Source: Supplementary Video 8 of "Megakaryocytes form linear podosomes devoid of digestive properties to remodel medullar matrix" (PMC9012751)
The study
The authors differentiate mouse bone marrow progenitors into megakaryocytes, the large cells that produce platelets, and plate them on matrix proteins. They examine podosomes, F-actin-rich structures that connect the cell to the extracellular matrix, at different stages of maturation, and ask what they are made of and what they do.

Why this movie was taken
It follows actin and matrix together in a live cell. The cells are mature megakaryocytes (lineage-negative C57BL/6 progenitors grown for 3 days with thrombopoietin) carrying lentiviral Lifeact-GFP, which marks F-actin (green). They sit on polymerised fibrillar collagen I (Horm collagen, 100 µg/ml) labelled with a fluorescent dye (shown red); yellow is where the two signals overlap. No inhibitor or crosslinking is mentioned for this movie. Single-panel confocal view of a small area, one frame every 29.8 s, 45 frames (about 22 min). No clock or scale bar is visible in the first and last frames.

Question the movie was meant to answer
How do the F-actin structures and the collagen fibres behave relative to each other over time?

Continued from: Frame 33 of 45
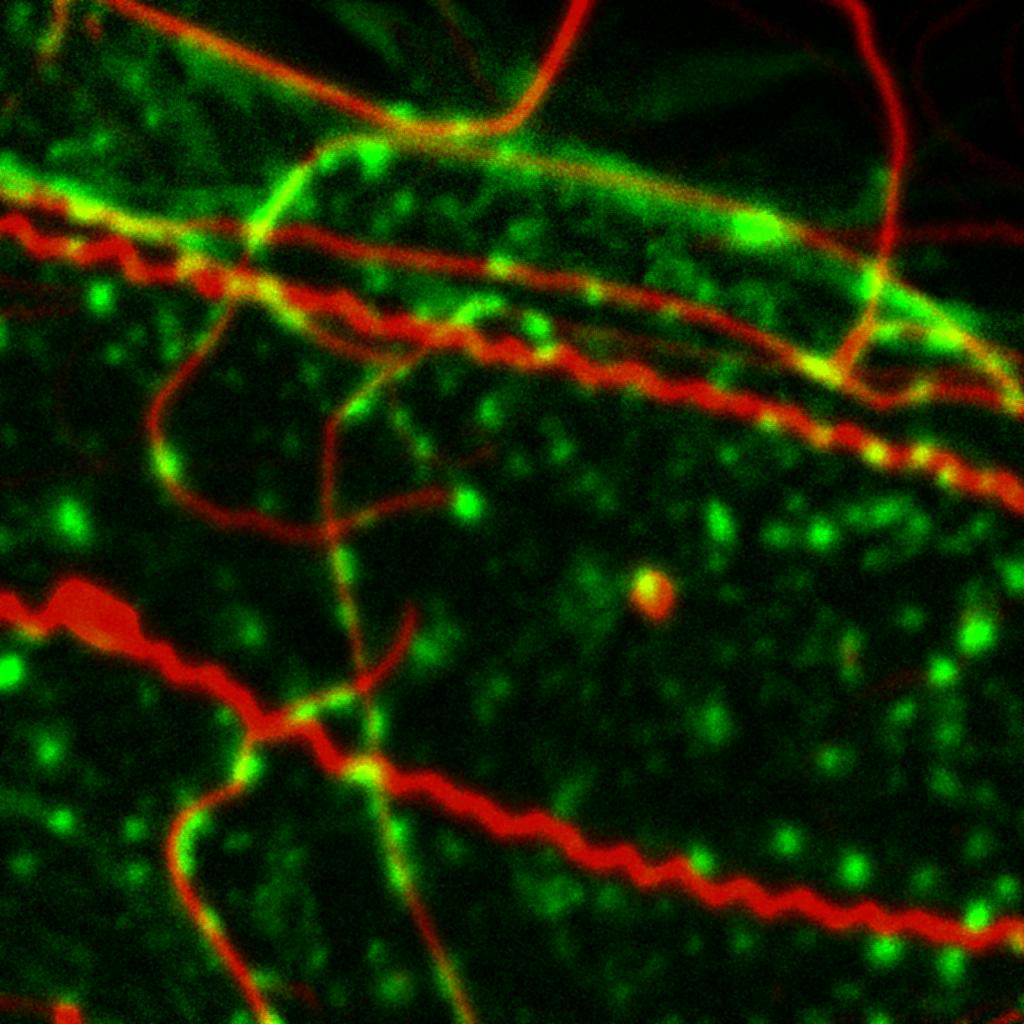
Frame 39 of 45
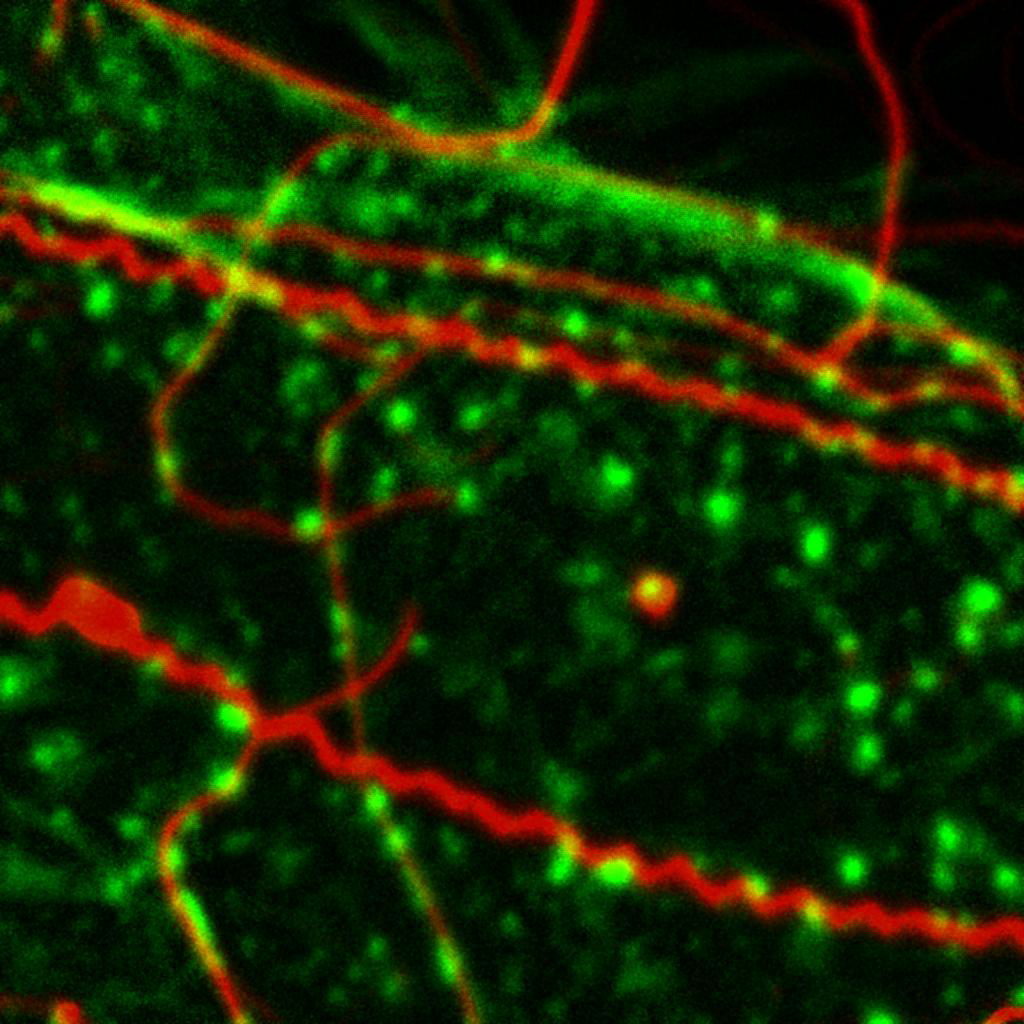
The megakaryocyte rebuilds F-actin along the arch as the arch's outward travel ends. The local thickening disperses, and a dense Lifeact band extends from the contact with the border fibre to the loop over about three minutes. The arch itself moves only a little, now inward, while the border fibre's bend is drawn inward more clearly. Load on the arch may be nearly balanced, with the actin band holding tension, but a stalled edge beginning to withdraw would look similar. F-actin thins on the linking strand, and the inner fibre's branch point creeps back from the arch, slightly widening the loop. The lower-left fibre bows further sideways with a stronger actin streak, suggesting continued local traction there.

Two free puncta stay almost in place for about 2.5 minutes without visible collagen, again showing that a lasting site does not need a labelled fibre. Another fades and returns at its site before disappearing. Actin on the rounded collagen piece dims and partly recovers, yet the piece remains, and no fibre is clearly degraded.

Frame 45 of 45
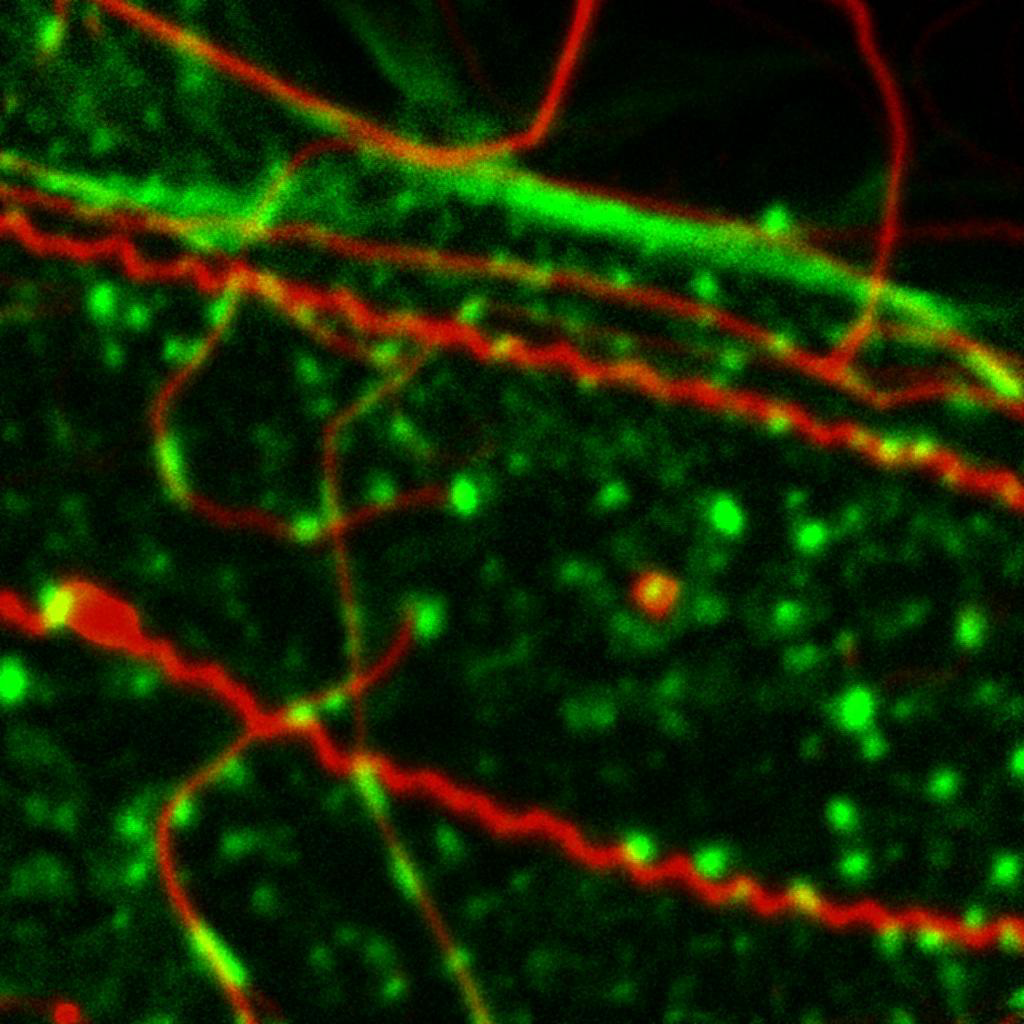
The megakaryocyte ends the movie drawing its margin back, with collagen following. Dense F-actin gathers again near the border-fibre contact within about a minute and stays high, mostly on the cell side of the arch. Over the last three minutes the arch and the border fibre's bend both move inward by similar amounts, but the Lifeact band withdraws further and leaves the arch's collagen much barer. Contractile actomyosin reeling in the contact is plausible, and an actin-rich edge retracting while its grip slips would look similar. At the left, the actin cable also separates from its fibre, so actin and fibre are not permanently coupled.

The lower-left fibre's upper kink straightens as its two actin spots disappear, perhaps because a local sideways pull was released.

Puncta fill the gap beside the thick fibre for about a minute, then mostly fade. Those at the two free fibre tips dim and return almost in place, supporting repeated assembly at these sites rather than one stable podosome.

Over 22 minutes, the cell swept a thin fibre far outward, then brought it back by only about a tenth of that distance; thick fibres stayed wavy, and nothing was clearly degraded.

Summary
The megakaryocyte adheres to collagen through turning-over F-actin puncta, probably dot podosomes, and through actin streaks along thin fibres that the study calls linear podosomes. In megakaryocytes such structures include talin, vinculin and actomyosin, and mature cells are thought to use them for traction rather than digestion (PMC12364889). Here, Lifeact and collagen alone show coupled movement.

One thin, actin-lined fibre dominates the movie. From the start it moved outward, crossing a thick wavy fibre and then a smoother one by about 5 min. For the first 3 min the cell's margin moved the opposite way, until the two met; a dense actin band then formed there and advanced with the fibre. The fibre slowed after 8–10 min, bowed into an arch, and reached its furthest point at about 15 min, with puncta filling the gap behind. Contact with a curved border fibre was lost at about 12.5 min and regained by 14.5 min. The margin then withdrew, and the arch returned by about a tenth of its travel while the actin band partly left it.

Thick fibres stayed nearly in place. No fibre was clearly cut.

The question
Partly answered. F-actin and collagen are coupled but not locked together. A thin fibre travels with its actin lining (frames 1–32), other thin fibres bend and make or break contacts (frames 17–33), and actin can leave a fibre (frame 14) or withdraw from it (frames 42–45). Movement of thin fibres past nearly stationary thick ones argues against stage drift and supports local cellular force. In the first 3 min the fibre moved against the withdrawing margin, so edge movement alone cannot explain that part; this favours traction by the linear podosome. After they met, pulling, pushing and edge advance cannot be separated, and force cannot be assigned to individual podosomes. The movie shows remodelling without clear degradation, but collagen dye bleaches by about 40%, and 22 minutes cannot exclude slow proteolysis.

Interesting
1. Actin puncta fade and return within a frame or two near two free fibre tips. Yet some free puncta hold one site for 15 minutes or more with no labelled collagen beside them, so tips are not uniquely stable. Unlabelled or thin collagen could mark those sites, or podosomes might reassemble on their own remains. Recurrence is fairly certain, the cause is not. Compare tips, shafts and free sites in faster 3D imaging, with labelled vinculin and blocked GPVI or α2β1.

2. Thick fibres carry rows of actin spots, some near bends (frames 10 and 33). In breast cancer cells, invadosomes prefer bent segments of collagen fibrils (PMC10709148), so podosomes might recognise curvature, or bend the fibre themselves. The zigzag looks sharper late, but the collagen signal is nearly saturated at first and bleaches, and the spacing of the bends does not change, so true compression is doubtful. Measure spot position against curvature, and waviness with and without blebbistatin and on cell-free collagen.

3. The fibre and the cell margin moved in opposite directions, met, and advanced together before both withdrew. The actin band at that meeting place could be a linear podosome, an actin-rich edge, or both merged. The movements are certain, the identity is not. Image myosin IIA, membrane and talin together, then cut the band by laser and look for fibre recoil.

